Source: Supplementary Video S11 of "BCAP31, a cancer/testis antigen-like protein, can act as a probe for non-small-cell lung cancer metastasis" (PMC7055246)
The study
The authors lower or raise BCAP31, an endoplasmic reticulum protein, in three human lung cancer cell lines (A549, PLA-801D, GLC-82) and compare cell behaviour, including movement and shape, with controls.

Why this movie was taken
It is one of 23 recordings, one per cell line and condition. By the order of the supplementary list, this is PN: PLA-801D cells transiently transfected (Lipofectamine 3000) with negative control siRNA, the control for BCAP31 siRNA. Live, unlabelled cells were imaged by digital holographic microscopy (HoloMonitor M4, 635 nm laser). There is one panel, apparently a tilted perspective view. Grey level follows the printed scale, 0.2 µm (dark) to 13 µm (white), presumably optical thickness; no fluorescent marker is used. Printed scale bar: 200 µm. The methods state imaging every 15 min for 96 h; no clock is printed, and whether this file covers the whole period is unsure.

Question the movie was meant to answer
How do control-transfected PLA-801D cells move, and do their area, shape, thickness or number change over time?

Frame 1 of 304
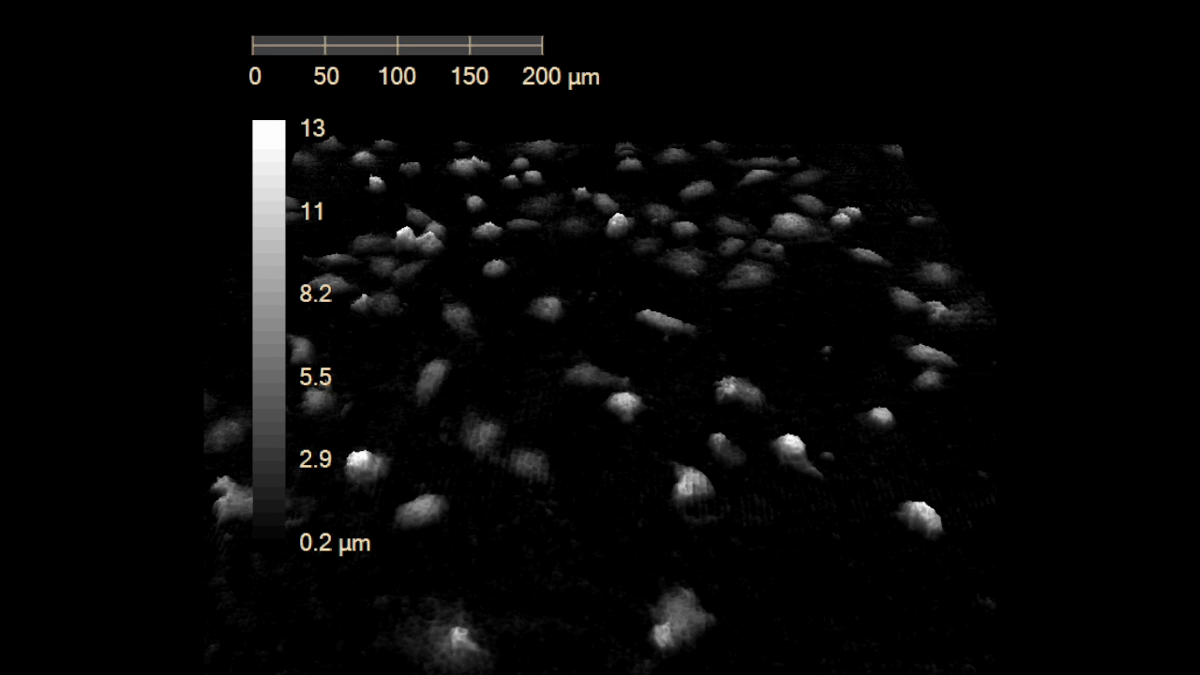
These PLA-801D lung cancer cells live attached to a culture surface, and their shape reflects a balance between adhesion, which with actin-driven protrusion spreads them flat, and actomyosin contraction, which rounds and thickens them. Crawling generally couples a protrusion at the front, new adhesions beneath it and retraction of the rear, while division generally requires temporary rounding. No marker is used: contrast comes from the phase delay caused by the cell's water-displacing contents, mainly protein, so brightness reports thickness and density together. BCAP31 is an ER membrane protein that helps export and quality-control other membrane proteins and takes part in apoptotic signalling. These cells received non-targeting siRNA, so BCAP31 should be unchanged, and their behaviour sets the baseline against which knockdown is judged, including any stress from lipofection.

At the start the population is sparse and mixed, with mostly single cells, a few small groups and much bare surface; the apparent crowding at the far side is partly perspective. Some cells are spread thin, others stand tall and compact, and a few are elongated. One thick cell tapers into a tail, suggesting a polarised, possibly migrating cell. The compact cells could be mitotic, loosely attached or dying; one frame cannot separate these, nor show movement.

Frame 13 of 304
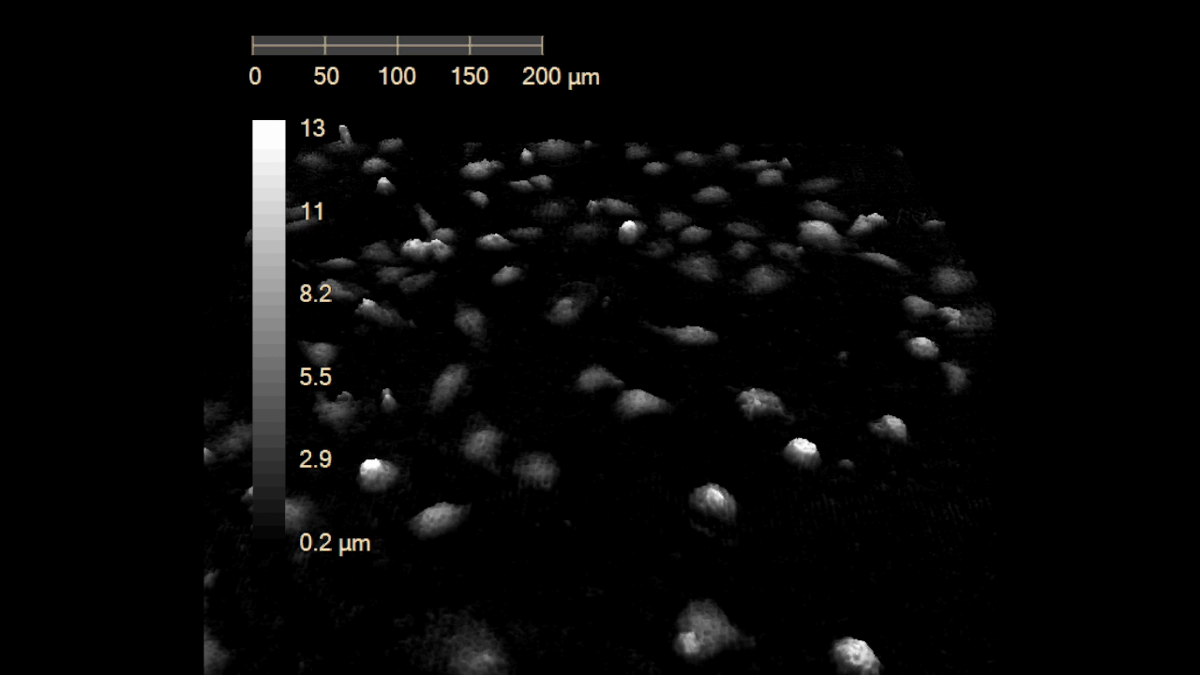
The PLA-801D cells are remodelling their shape individually, with little clear net travel so far. The tailed cell draws its tail into a broad wedge, then becomes compact and tall while its body stays near the same small neighbouring particle. This weakens my reading of it as migrating: actomyosin contraction and loss of rear adhesion probably pulled the tail in, and the rounding could be mitotic entry, a pause in crawling or stress. A second cell, at the right side, also rounds up, but neither divides here.

Other cells change differently. One compact cell flattens into a longer dome, consistent with renewed adhesion and spreading, while an elongated cell shifts its bulk to the opposite end and trails a thin process, suggesting reorganised polarity. A thin cell near the tailed one is lost from its place, as is a thick cell in the foreground; a similar compact cell appears nearer the viewer, perhaps the same cell relocated after weak attachment. The shift shared by cells and debris is field drift, not migration.

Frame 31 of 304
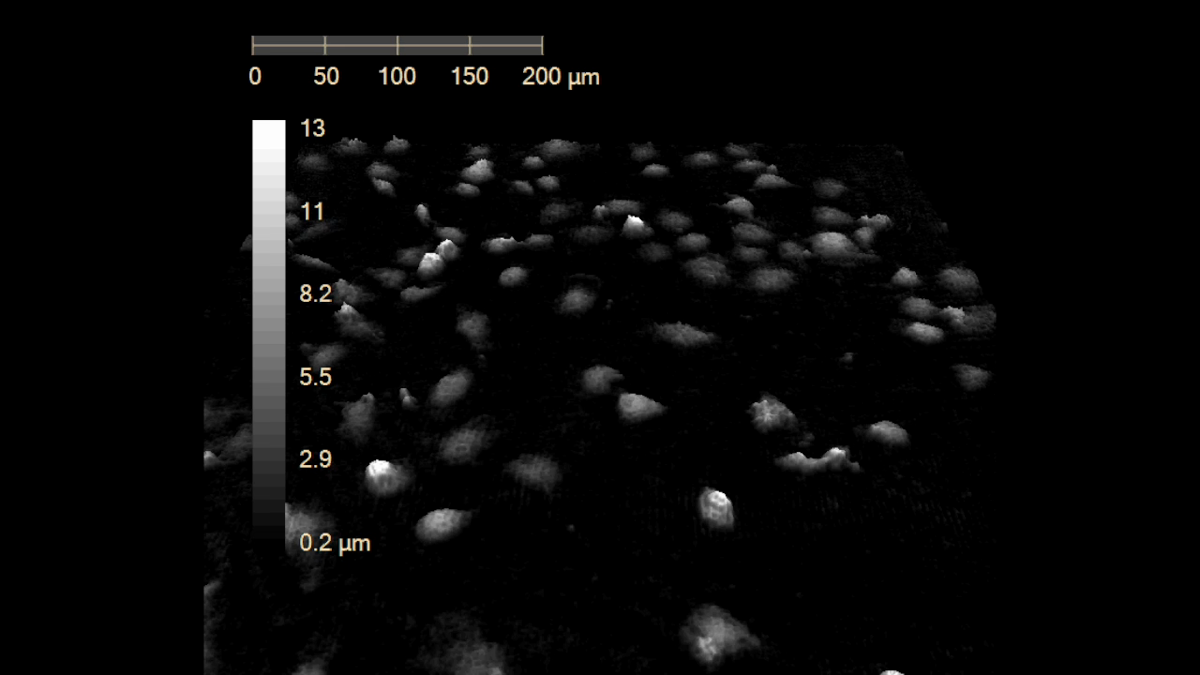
The formerly tailed cell divides, so its rounding was entry into mitosis rather than a pause or a stress response. It stays tall and compact, then splits into two similar, touching domes beside the same small particle. Underneath, an actomyosin ring has probably pinched the cell in two after chromosome separation, which this label-free signal cannot show. The daughters then flatten and lengthen apart as adhesion returns, still joined by a low strand, perhaps a midbody bridge, so abscission may be incomplete. This shows that the control cells still proliferate after transfection.

Rounding does not always lead to division: two compact cells toward the right side flatten into broader domes without splitting. A cell nearer the viewer becomes narrower and thicker, possibly the next to enter mitosis. Farther back, an elongated cell trails a thin process toward a large neighbour, moves its bulk away, then retracts the process and becomes compact, the clearest crawling step so far.

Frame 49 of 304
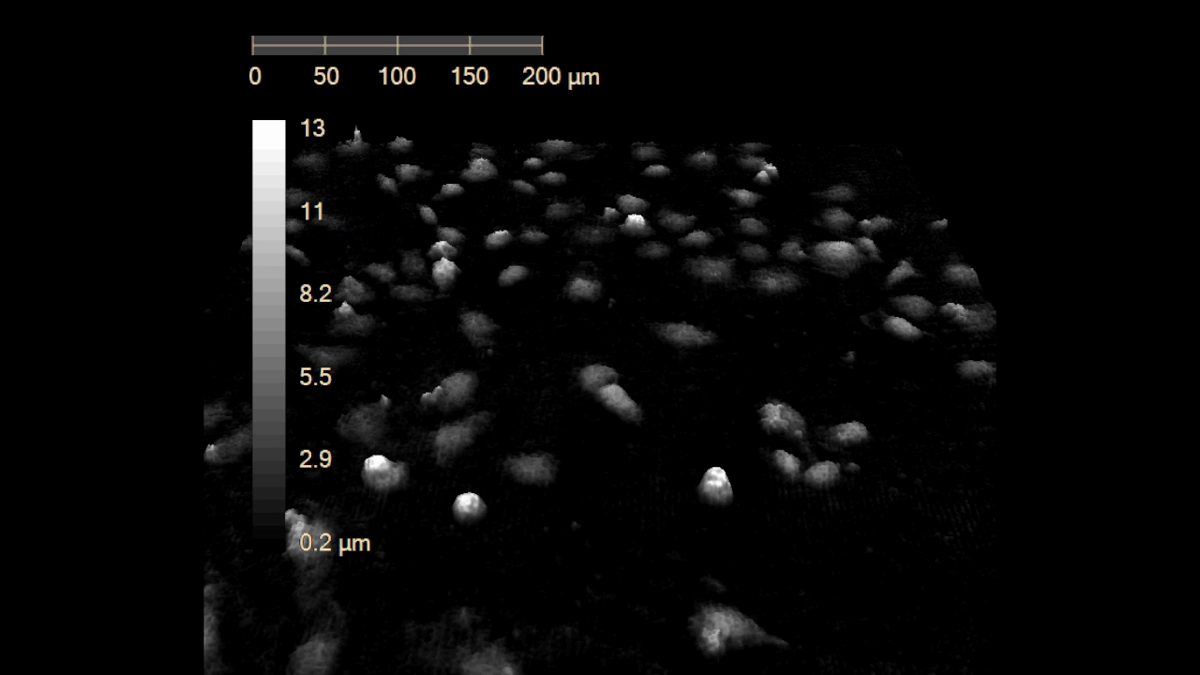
Another PLA-801D cell rounds up, probably as it enters mitosis. The long dome nearest the viewer among the left-hand cells holds its shape until the last recorded image of the interval, where it has become a tall, smooth ball, consistent with loss of adhesion and rising cortical tension. The thick cell I suggested might divide next also stays tall and narrow but has not split, so mitotic delay, weak attachment or stress remain possible. Far back, a cell contracts and then shows two adjoining peaks, perhaps a second division, though a neighbour lying close against it could look the same.

On the right, the low, lumpy strand resolves into two separate domes, the daughters of the first division, so abscission may now be complete. At the centre, one cell loses its pointed outer tip and lengthens against its neighbour, suggesting rear retraction and crawling into contact. In the foreground, a broad cell draws out a tapered process, becoming polarised with little net travel.

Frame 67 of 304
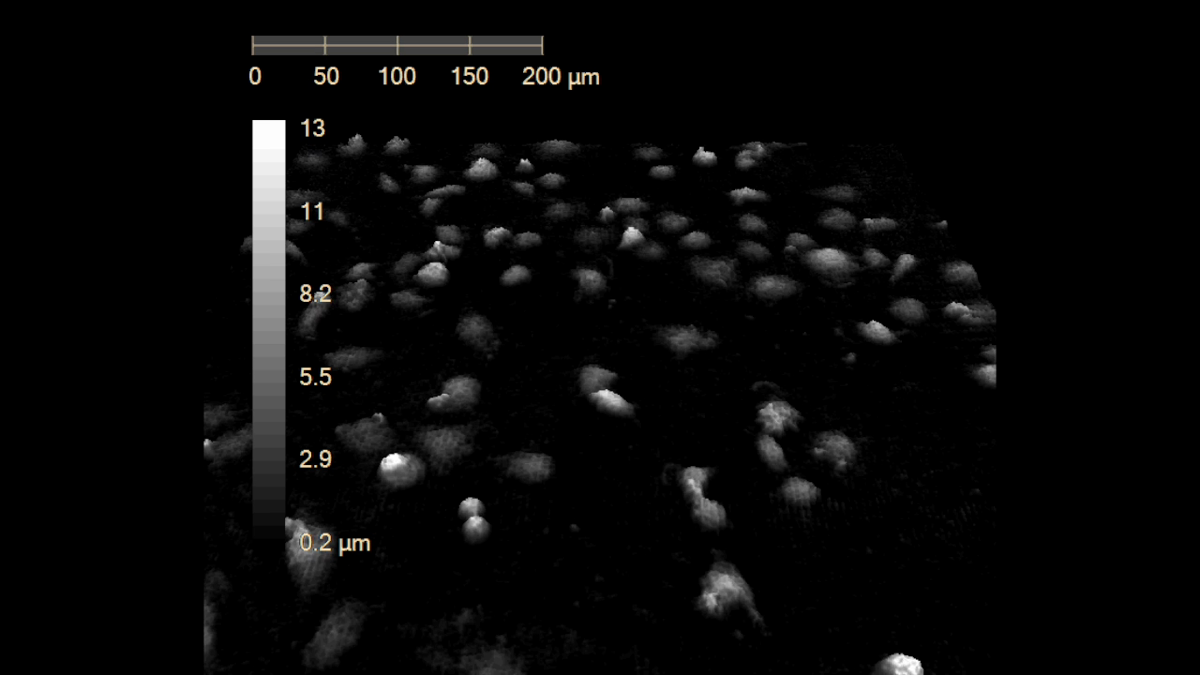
Two PLA-801D cells complete mitosis, which settles the open question about the tall, narrow cell: it was preparing to divide rather than failing to attach. It indents first, becomes two lobes, then lengthens and thins as its halves spread apart. They stay joined by a waist, and a faint thin rim at the far end suggests that lamellar protrusion has resumed. The smooth ball among the left-hand cells is still a single body when the first cell already has two lobes, then appears as two compact, touching domes that have not yet spread. Cortical actomyosin probably drives both cleavages, with adhesion rebuilding afterwards at different stages.

The tapered foreground cell now crawls. Its body advances away from the viewer, a thin projection appears ahead, and the tapered process trails behind, so its polarity has become real displacement. In the right-hand group, one of the first daughters lengthens, moves against a lumpy neighbour and then partly separates, while the others spread or round up, suggesting transient contacts rather than stable cohesion. A thick cell also comes back into view at the near edge, probably the one that left there earlier.

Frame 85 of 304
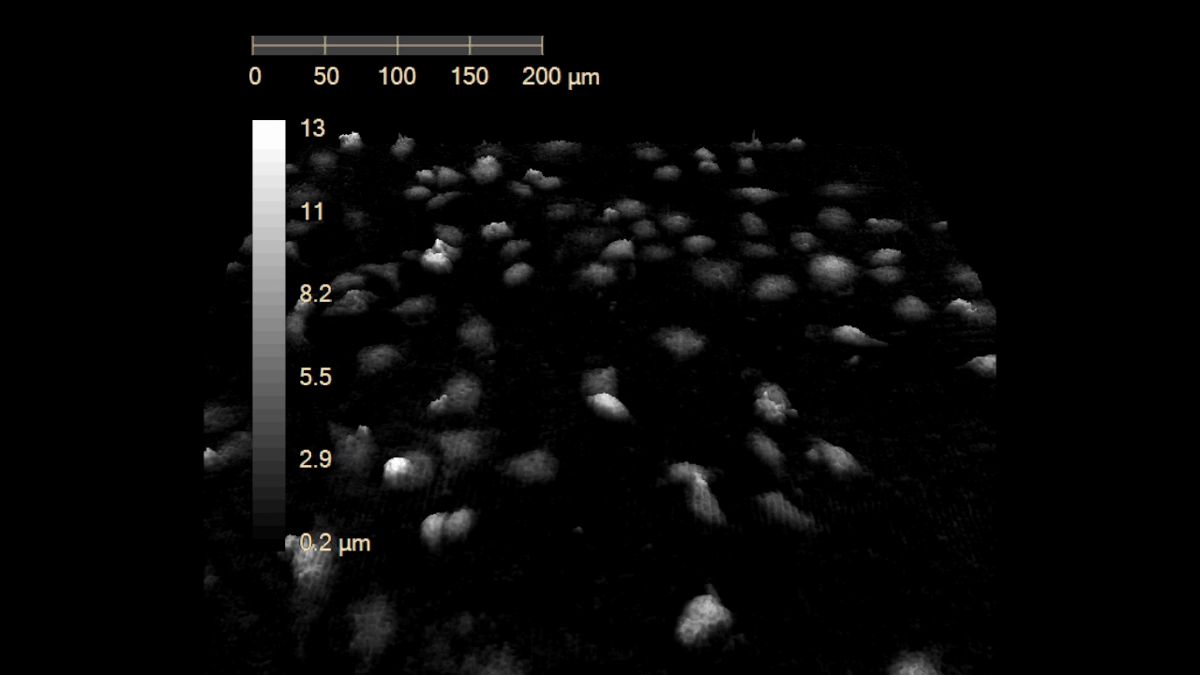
The newest PLA-801D daughters now return from mitosis to adhesion. The two compact balls swing from front-to-back to side by side, then broaden into larger, dimmer domes that still touch, as expected when cortical tension falls and adhesions rebuild. The older pair stays in contact: its far daughter spreads into a broad, thin-edged cap while the nearer one lengthens, so the two are taking up different shapes.

The foreground cell reverses. It first loses its viewer-side tail, then its body moves back toward the viewer and tapers on the opposite side before becoming compact. Its earlier advance was therefore brief, and front and rear have probably been reassigned through new actin protrusion and contraction. The clearest crawler is now a cell farther back on the right: a thin lamella extends ahead, a pointed rear trails, and its body passes a nearly stationary particle. In the right-hand group, one spread cell and one dome become elongated without dividing, again showing that these cells repolarise individually.

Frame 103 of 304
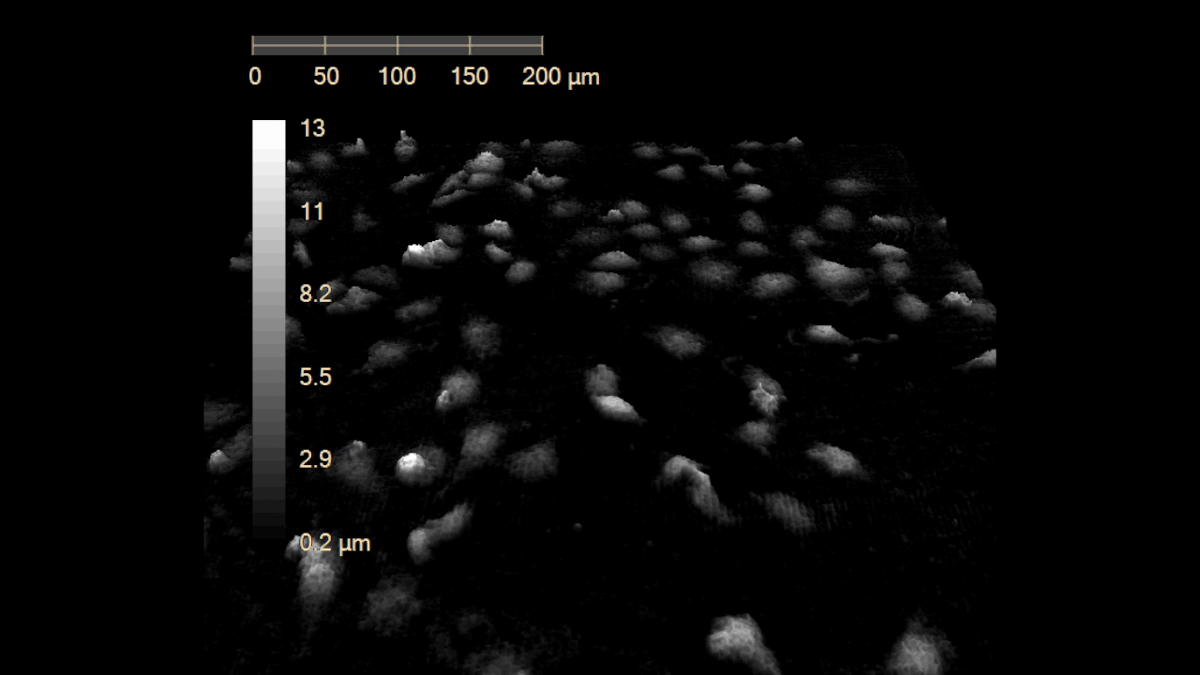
The PLA-801D cells spend this interval spreading and crawling, with no clear new cleavage. The left-hand daughters pivot and draw into one rod-like outline, then show a waist between a compact near lobe and a longer far lobe. They are probably respreading while still in contact or joined by a bridge; this view cannot tell which. The older pair also stays attached, its far daughter thickening where the two meet.

The right-hand crawler advances while its rear thins into a long, beaded strand, suggesting that some rear adhesions hold as the body pulls away. The foreground cell loses its far-side point, keeps moving toward the viewer and then extends a tapered process on that side, so its reversal persists. Farther back on the right, a large, thick dome flattens and broadens without splitting, consistent with renewed adhesion. The compact bright cell at left shifts against or over its flat neighbour and becomes rounder; mitotic entry or weak attachment could explain this.

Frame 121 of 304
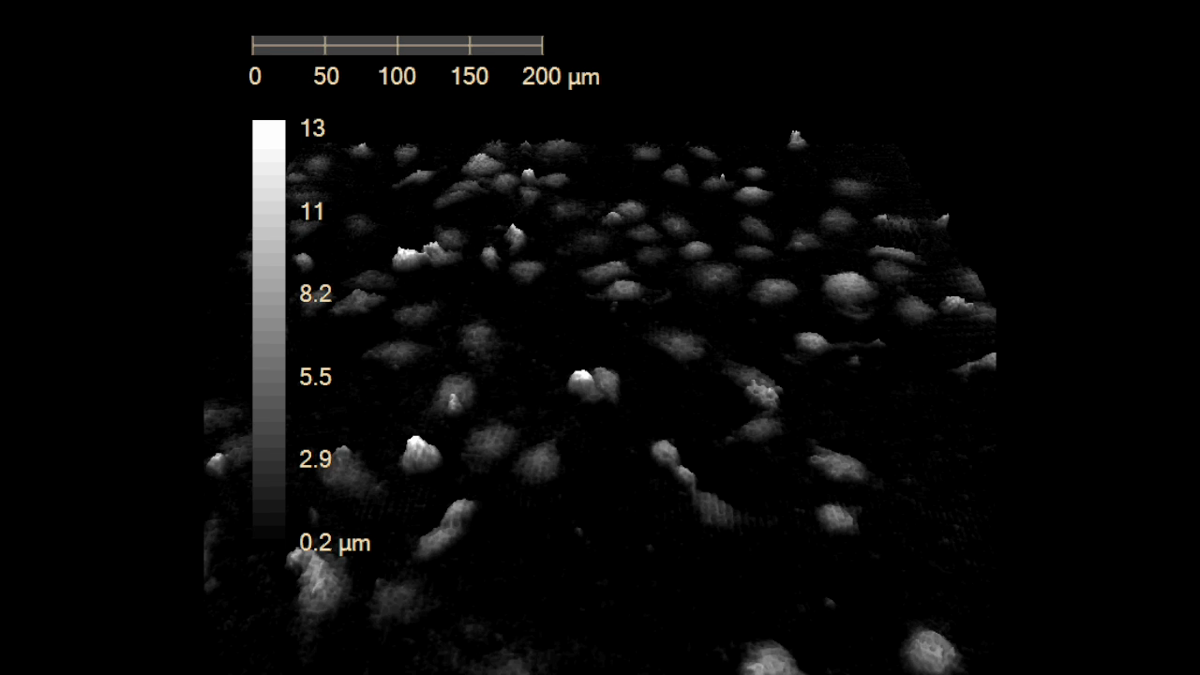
The PLA-801D cells mainly contract and retract in this interval, and none clearly divides. At the centre, the thick member of a touching pair keeps its pointed end in the first recorded image, and in the next has pulled it in and become a tall, compact ball. It later sits beside its thin neighbour rather than in front of it, so contact persists while the cell pivots. Cortical actomyosin contraction probably drives the rounding; mitotic entry is possible, but repolarisation fits too.

Nearer the viewer on the right, a thin spread cell, one of the two daughters of the first division, first stretches toward the older daughter pair, then withdraws and shortens into a thicker body farther away, as if its rear adhesions released. The older pair itself draws out: its far lobe becomes a compact knob joined by a narrow, beaded neck to a flat, spread part, suggesting pulling between still-connected daughters.

The foreground cell continues toward the viewer and begins to leave the field. The large dome at right has rounded up again, so its earlier flattening was temporary. At left, the bright cell and its flat neighbour now form one peaked mass whose boundary cannot be resolved.

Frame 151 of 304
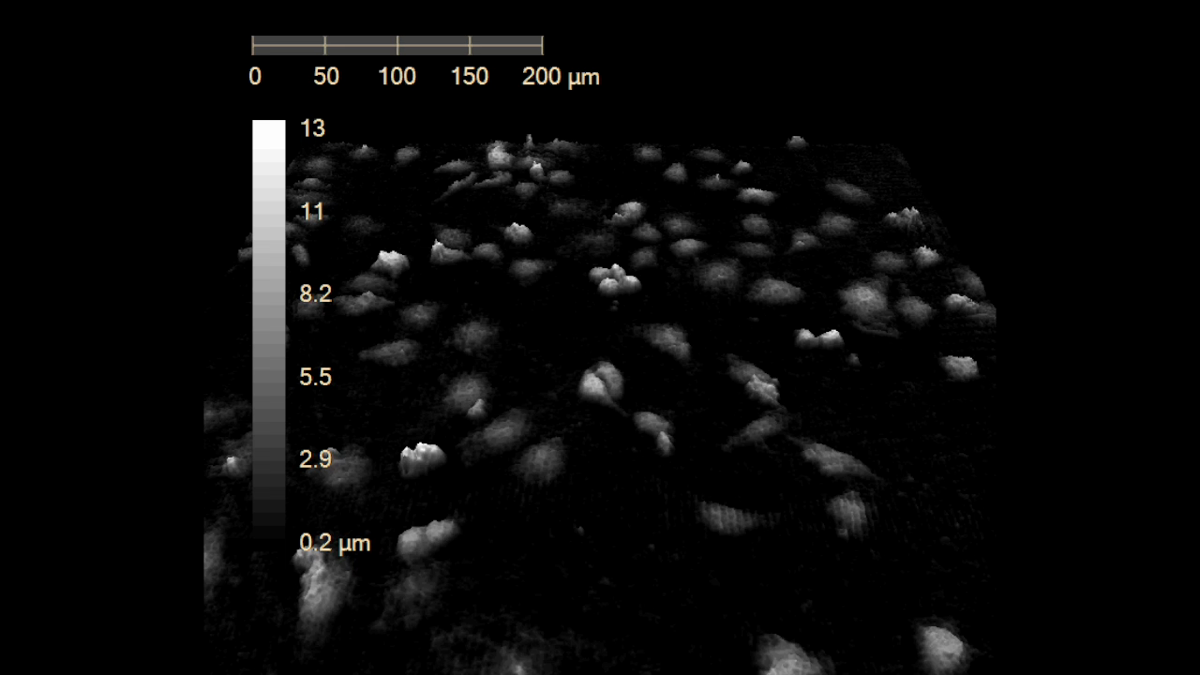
The PLA-801D population enters a burst of mitosis. Behind the central pair, two neighbours divide one after the other: the farther rounds up and splits first, then the nearer loses its side processes, balls up and cleaves two recorded images later, leaving a cluster of four compact lobes. They are unlikely to be freshly born sisters sharing a cell-cycle schedule, because they began the recording several cell lengths apart; the farther one was a long-compact cell that flattened and crawled up against the other well before either rounded. A cue shared through contact, or coincidence, fits as well. The right-hand crawler pulls in its beaded tail, becomes a smooth ball and then two lobes, so it has switched from migration to division, probably by dismantling adhesions and raising cortical tension.

The older daughter pair breaks its narrow neck early on and the two cells stay apart, consistent with late abscission or release of a contact. The left-hand pair remains joined at a waist. The central ball never cleaves; it lowers as a tapered process appears from the pair, favouring repolarisation over mitosis. The left bright cell becomes tall, then broad and notched, possibly dividing, though its jagged surface makes this uncertain.

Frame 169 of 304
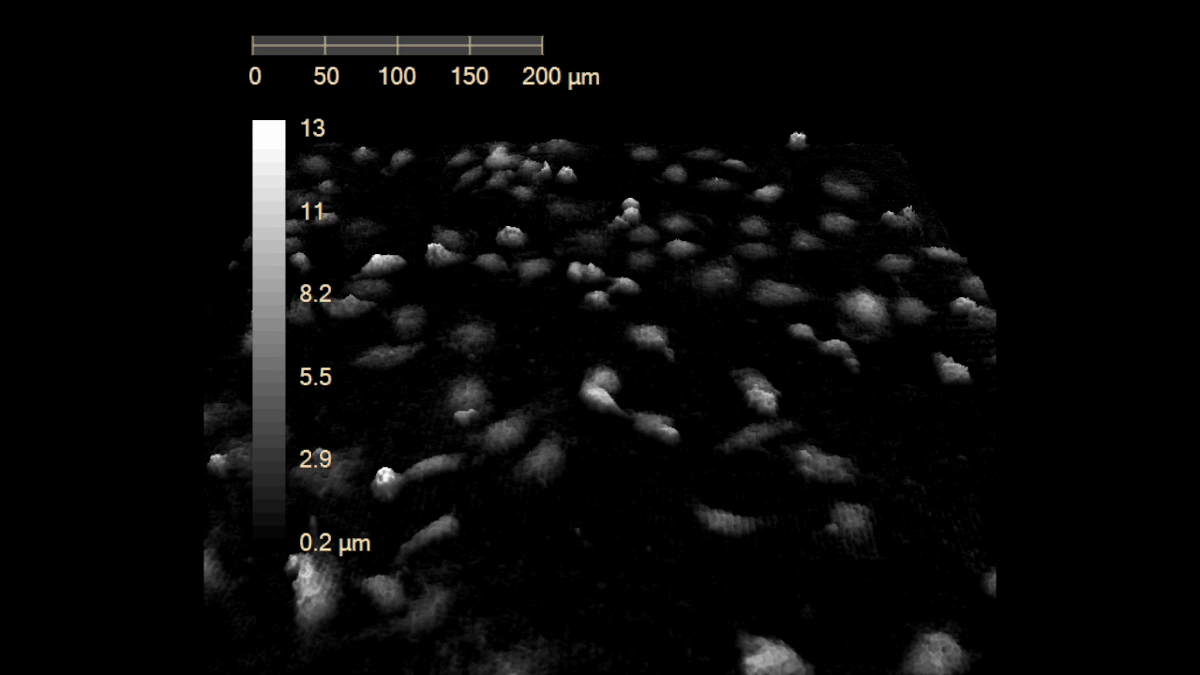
The PLA-801D cells now leave mitosis: the burst of divisions gives way to daughters rebuilding adhesions and pulling apart. The four-lobed cluster loosens as its cells flatten and spread outward, and the former crawler's daughters move apart and lengthen while a low strand still links them. The left-hand pair stretches its waist into a thin tether that, by the end, tapers from the farther daughter and fades just short of the nearer one. Opposing traction probably thins this last bridge or contact, but whether it has broken is unclear.

The jagged bright mass resolves into a tall knob and a thin, elongated partner. Unequal respreading after division would fit, but so would the bright cell and its flat neighbour separating again, since two bodies appeared to merge and two come out. Far back, another cell balls up, stays a single ball for two recorded images and then becomes two stacked lobes, a further cleavage. At the centre, the tapered process lengthens to meet a stretching neighbour.

Each recorded image is held for six frames, so changes between recorded images cannot be read as fast cell motion.

